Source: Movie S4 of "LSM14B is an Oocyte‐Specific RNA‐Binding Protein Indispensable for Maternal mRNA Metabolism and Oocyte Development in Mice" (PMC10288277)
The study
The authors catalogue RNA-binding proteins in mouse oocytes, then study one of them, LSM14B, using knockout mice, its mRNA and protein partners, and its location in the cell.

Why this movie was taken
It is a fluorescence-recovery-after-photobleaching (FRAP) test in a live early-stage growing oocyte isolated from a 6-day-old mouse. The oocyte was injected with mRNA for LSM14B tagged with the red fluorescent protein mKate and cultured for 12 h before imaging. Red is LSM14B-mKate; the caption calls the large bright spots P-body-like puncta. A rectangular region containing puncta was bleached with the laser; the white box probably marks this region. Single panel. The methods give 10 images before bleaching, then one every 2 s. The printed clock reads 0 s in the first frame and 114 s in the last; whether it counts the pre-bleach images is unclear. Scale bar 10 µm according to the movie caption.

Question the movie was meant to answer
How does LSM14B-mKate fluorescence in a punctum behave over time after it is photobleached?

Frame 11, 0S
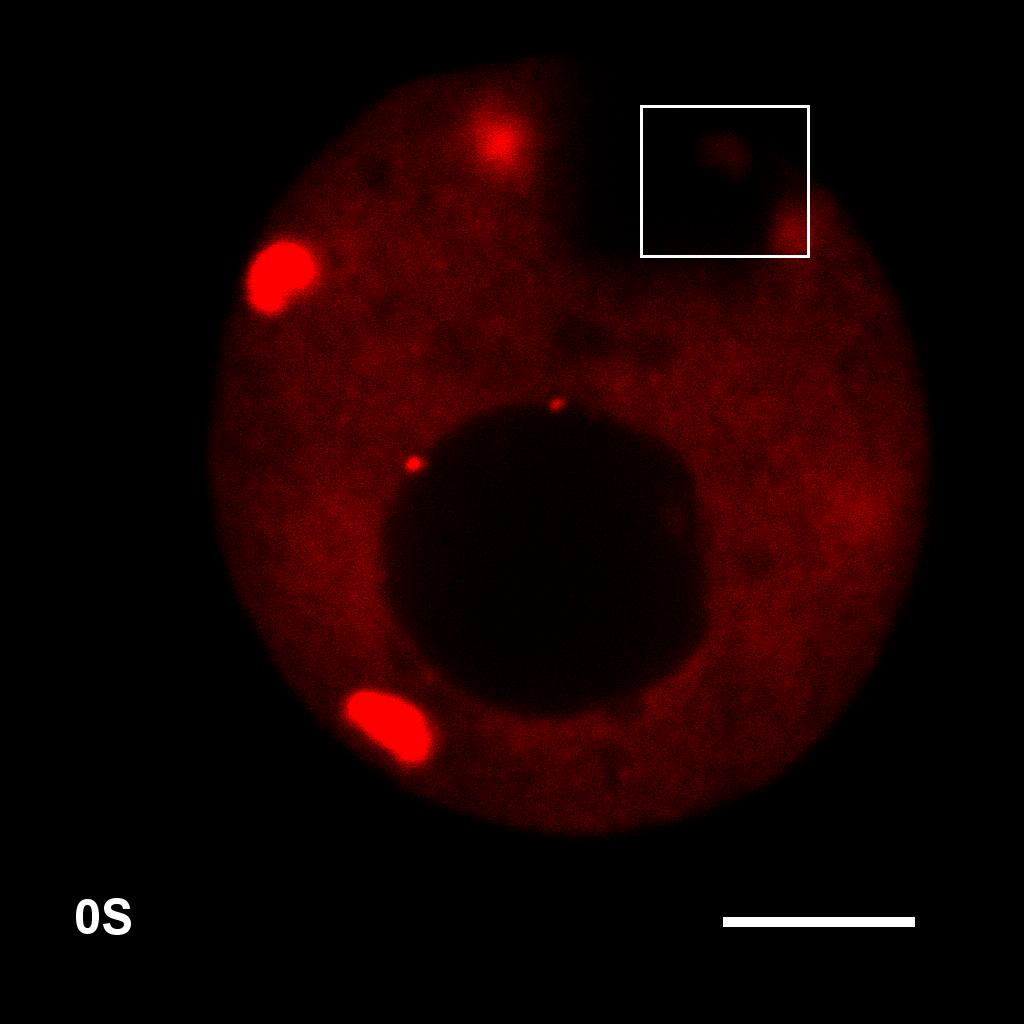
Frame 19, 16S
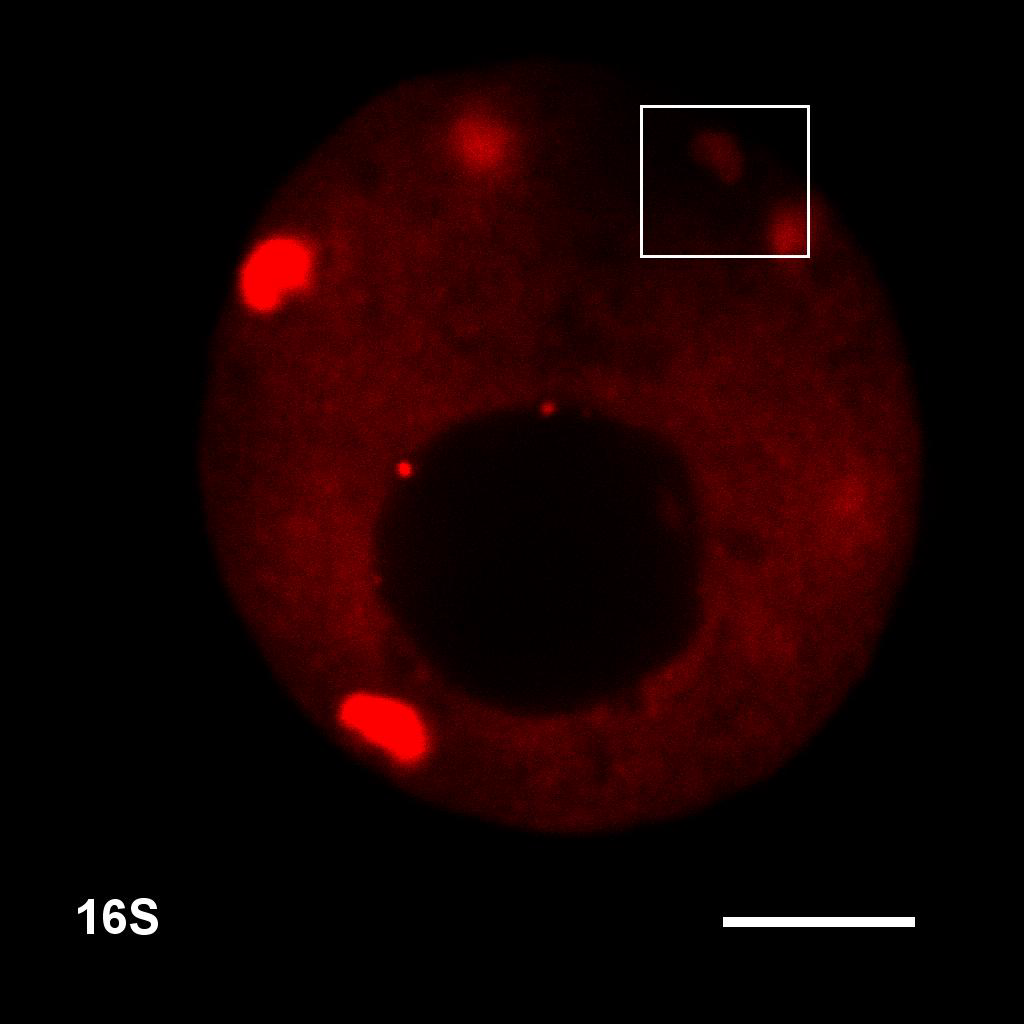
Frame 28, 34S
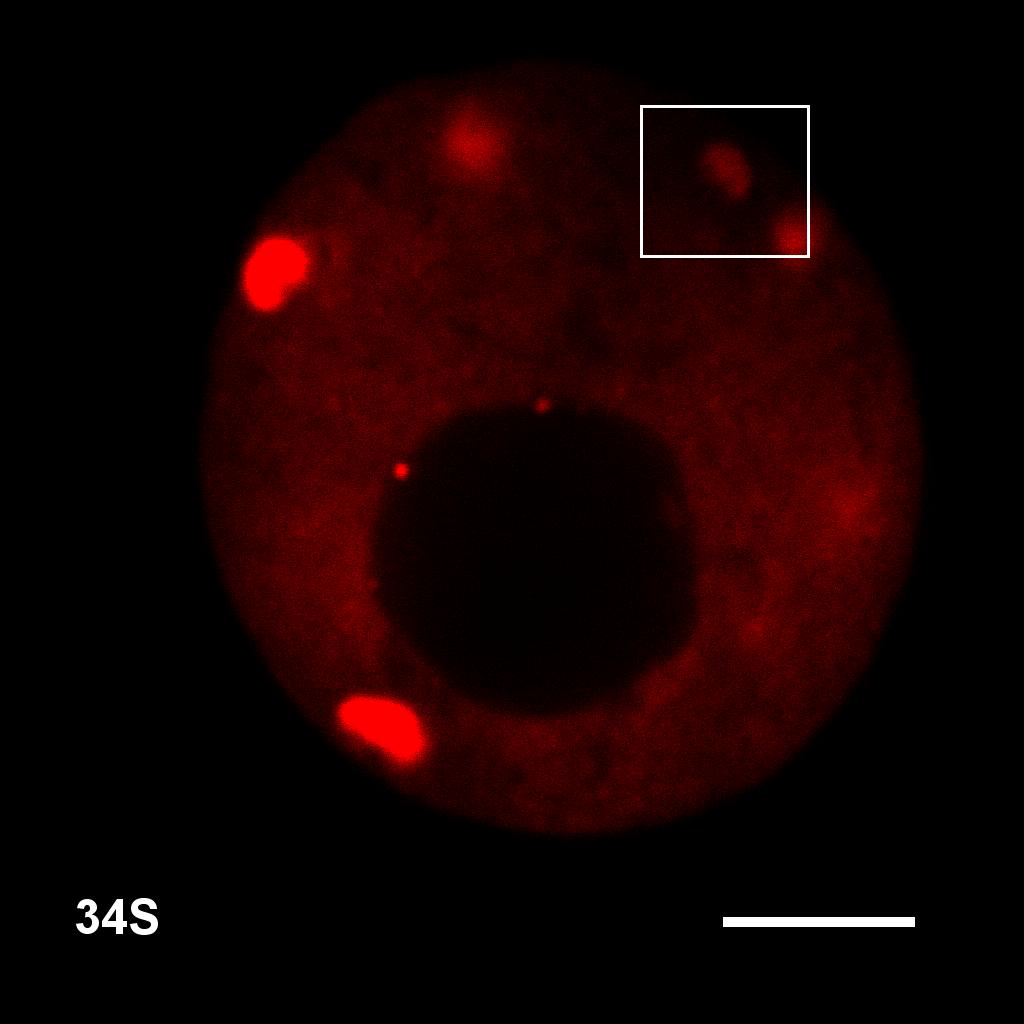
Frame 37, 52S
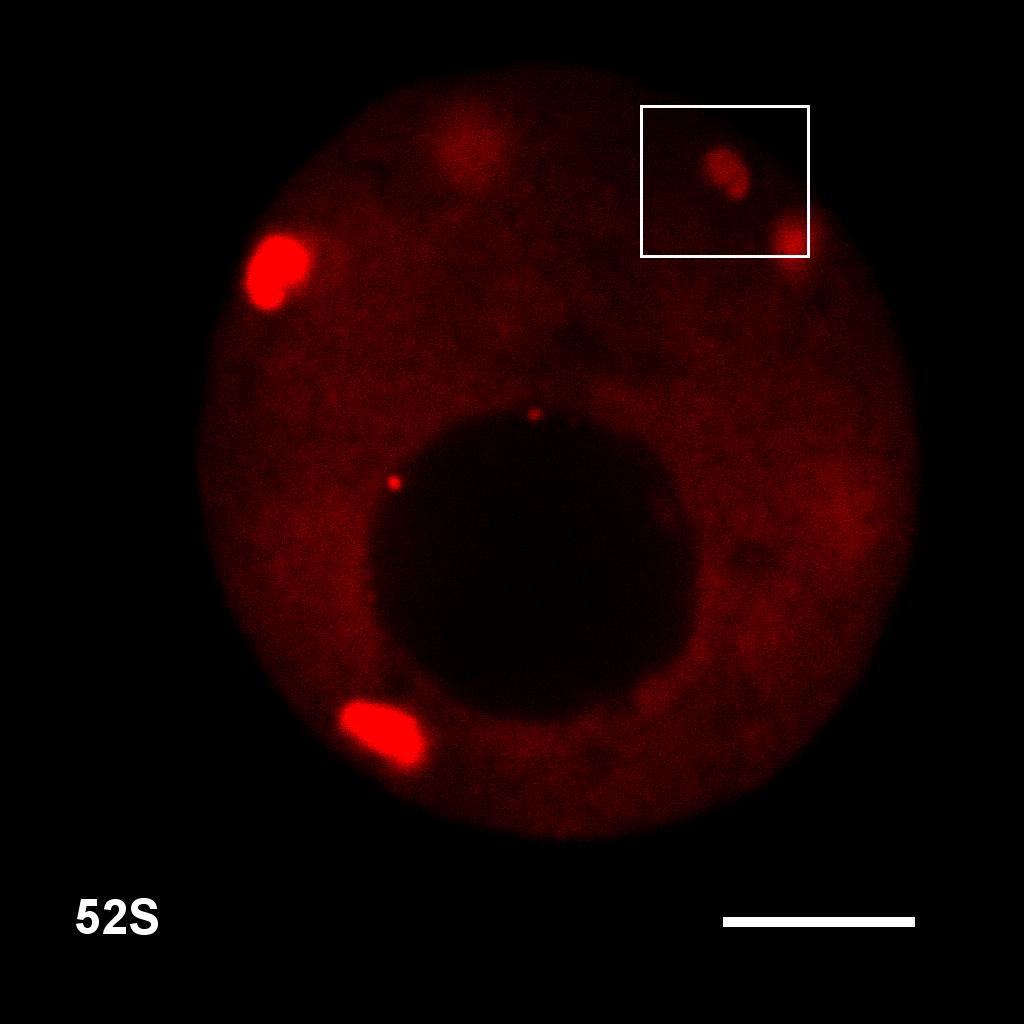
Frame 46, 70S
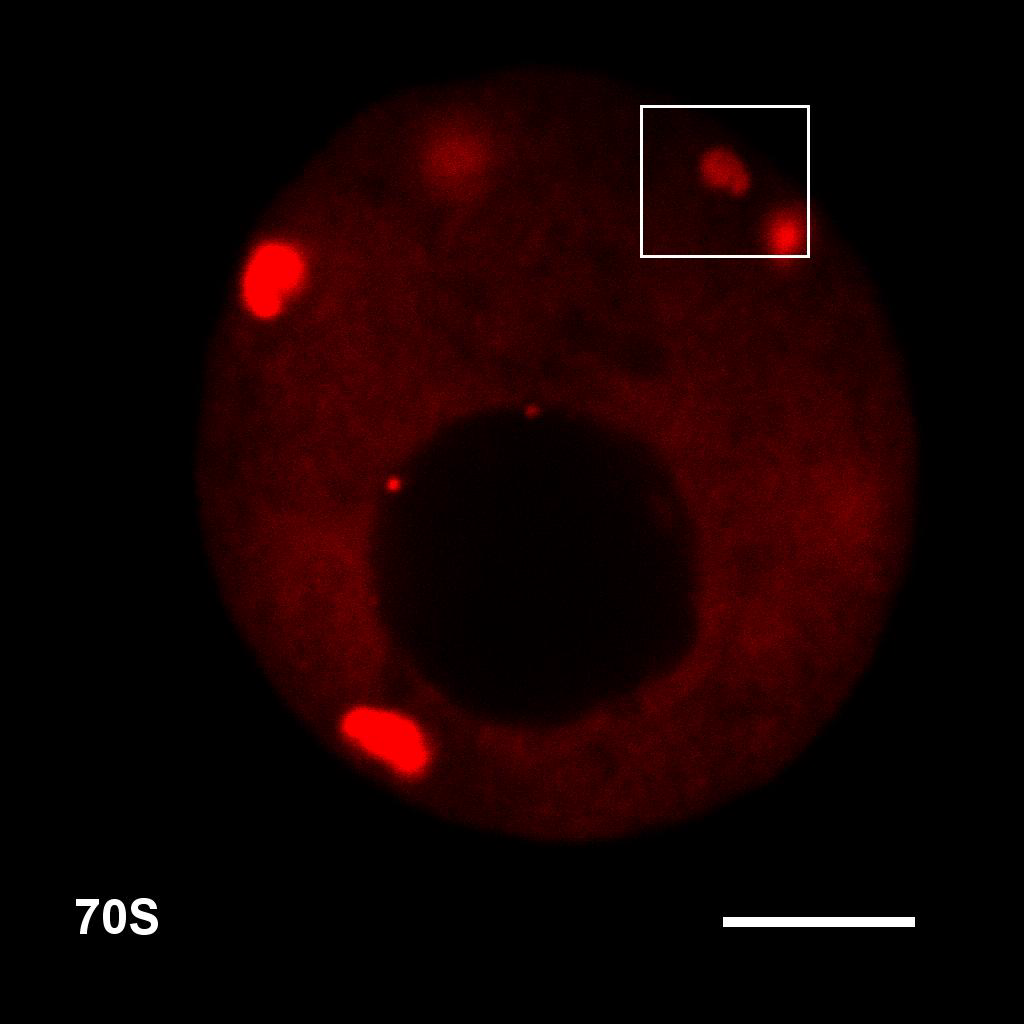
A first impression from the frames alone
Cortical LSM14B bodies move apart across the bleached zone and pair up with their outer neighbours, by more than rigid rolling easily allows. Seen (rough estimates from the contact sheets): the bleached body and the blurred cortical body on the far side of the dark zone move from about 12 µm apart just after bleaching to about 15 µm by 90-114 s. Over the same period the bleached body closes on the box-edge body from about 5 to 3.5 µm, and the far-side blurred body comes roughly 2 µm nearer its in-focus cortical neighbour. The two in-focus bodies on the opposite side of the cell keep their spacing. Inference: a rigid cell can change projected spacing only if the bodies differ in depth. Gaining about 3 µm this way would need roughly 9-10 µm of initial depth difference, yet the blurred body was compact and fairly bright just after bleaching. Local cytoplasmic or cortical movement carrying the bodies is therefore a serious alternative to the notes' rolling explanation. It could reflect cytoskeletal or organelle rearrangement, and a response to laser damage is possible. The convergence may also show how neighbouring bodies come to touch and become lobed.

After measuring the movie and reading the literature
Oocyte granules shift apart; cause not settled
In the one available photobleaching movie of a young mouse oocyte, bright RNA-protein bodies either side of the bleached patch drift about 3 µm apart in the image and closer to their outer neighbours, but a single image plane cannot show whether the cell rolled or the bodies really moved inside it.

What could not be settled comes first. This is one oocyte, filmed in one optical plane. Telling rolling from real internal movement needs depth, and there is none. Two tests of rolling that could be run came out against it or were uninformative.

What is seen is solid. The bleached LSM14B body and a blurred body across the dark zone separate from 11.9 to 15.3 µm. The bleached body closes on the box-edge body from 5.6 to 3.6 µm, and the blurred body on its left neighbour from 13.3 to 11.3 µm. Jitter is below 0.1 µm and three ways of defining body centres agree. Two nuclear-rim dots keep their 8.1 µm spacing, and the cell outline does not change. Count: 1 of 1 oocyte.

The everyday explanation is that a loose, round cell rolled, so that bodies at different depths shifted in projection. In favour, the separation step, refocusing of the blurred body, re-orientation of the bleached body and a passing change in the left-hand pair coincide around frames 48-56. The speed, about 1.8 µm/min, is also far above the 0.04 µm/min reported for the mouse oocyte nucleus.

Against it, a rigid 3D rotation leaves 0.23 µm of misfit where synthetic rigid motion leaves 0.06. The fit's 90% improvement means nothing by itself: 12 of 20 made-up non-rigid motions were absorbed as well or better. A full rigid account needs the separating bodies 10-13 µm apart in depth, close to the first reader's estimate. When depths are limited by how sharp the bodies look, rolling yields about 1.3-2 of the 3.3 µm. Those limits are my judgement, and saturated bodies cut at changing heights can shift their apparent centres.

So I put near-complete rolling at about half, and a local contribution above 1 µm at about 40%. Local flow was not seen: texture near the bleached zone could not be tracked. A laser cause is untested; one pair was converging before the pulse and the largest step came over a minute later. Pairing towards fusion is not supported, as no bodies merge. The HEK293 movie does not repeat the shift (0 of 1), but an attached cell cannot roll.

The paper reports recovery only; the text, Figure 6G and Figure S7 do not describe spacing. Eight searches found no match. Another oocyte study realigns its FRAP series before measuring. A fast z-stack, with and without bleaching, would decide.

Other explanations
1. Local cytoplasmic or cortical movement adding more than 1 µm (about 40%). For: rigid misfit four times noise, depth-limited fit covers only about 1.3-2 of 3.3 µm; centroid definition does not explain it; C turns about 48 degrees in-plane (frames 31-57) while the cell turns 1-3 degrees. Against: no coherent flow could be shown, since texture correlations near the bleached zone were about 0.5-0.7 with inconsistent arrows; a tilting irregular body can also seem to turn; centroids of saturated, sectioned bodies may err by tenths of a µm. It would be fast compared with known nuclear movement.
2. Response to the laser (about 8%, overlapping with 1). For: A-B changes at -0.101±0.010 µm/frame just after bleach against +0.008±0.017 before; the bodies jump about 1 µm at the bleach. Against: only 10 pre-bleach frames, whose error allows the later B-C rate; C-D was already shrinking; largest step at about 75-90 s; no unbleached control. Untested.
3. Tracking, saturation, bleaching or box artefact (under 5% for the whole effect): thresholds agree; D clipping moves C-D by 0.2-0.35 µm.
4. Cell flattening: outline axes unchanged; unlikely.
5. Pairing towards fusion: 0 mergers in 1 oocyte over 68 frames; not supported, and not tested on longer times.

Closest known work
Nearest opened: PMC7054987: large objects in fully grown mouse oocytes are moved by actin-vesicle activity towards the centre; basal nucleus velocity about 0.04 µm/min. Same: micrometre objects displaced in prophase oocyte cytoplasm. Differs: inward and much slower, against about 1.8 µm/min here, between cortical bodies. Left as new: only the projected spacing change in one early growing oocyte.
PMC13524057 (opened by keyword): RNP compartment in growing mouse oocytes; its FRAP series were realigned with StackReg first, so sample motion is a known nuisance. No cortical LSM14B-body movement in the passages seen.
PMC10425512 (opened by keyword): LSM14B in P-body-like granules; function and fixed localisation in the passages seen.
PMC11579420 (opened by keyword): DDX6/LSM14B function; nothing on body spacing in the passages seen.
PMC5688094 (not opened): Drosophila oocyte flows; a lead only.
Eight searches returned no report of LSM14B bodies separating after bleaching.

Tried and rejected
The claim that rigid rotation is favoured because it absorbs 90% of the misfit: withdrawn after the surrogate test. The surrogates keep each body's real time course, so they test the directions of motion, not the shared timing.
First texture tracking: the patch left of C locked onto the static box line (correlation 0.95) and was discarded. The masked repeat was too weak near the bleached zone to show or exclude flow, although the first version recovered the displacements of A, E and n1 within about 0.15 µm per coordinate.
Four-body rigid fits (rms 0.145 with B and C far apart in depth, 0.34 within 4 µm) are weakly constrained; not used. Absolute depths and tilts in free fits are degenerate, with implausible values in some frames.
Blur as depth: B widens to 1.8 µm (frame 37) then sharpens to 1.0 (frame 57), while the free 7-body fit gives only endpoint depths that decrease; uncalibrated, mildly against simple rolling.

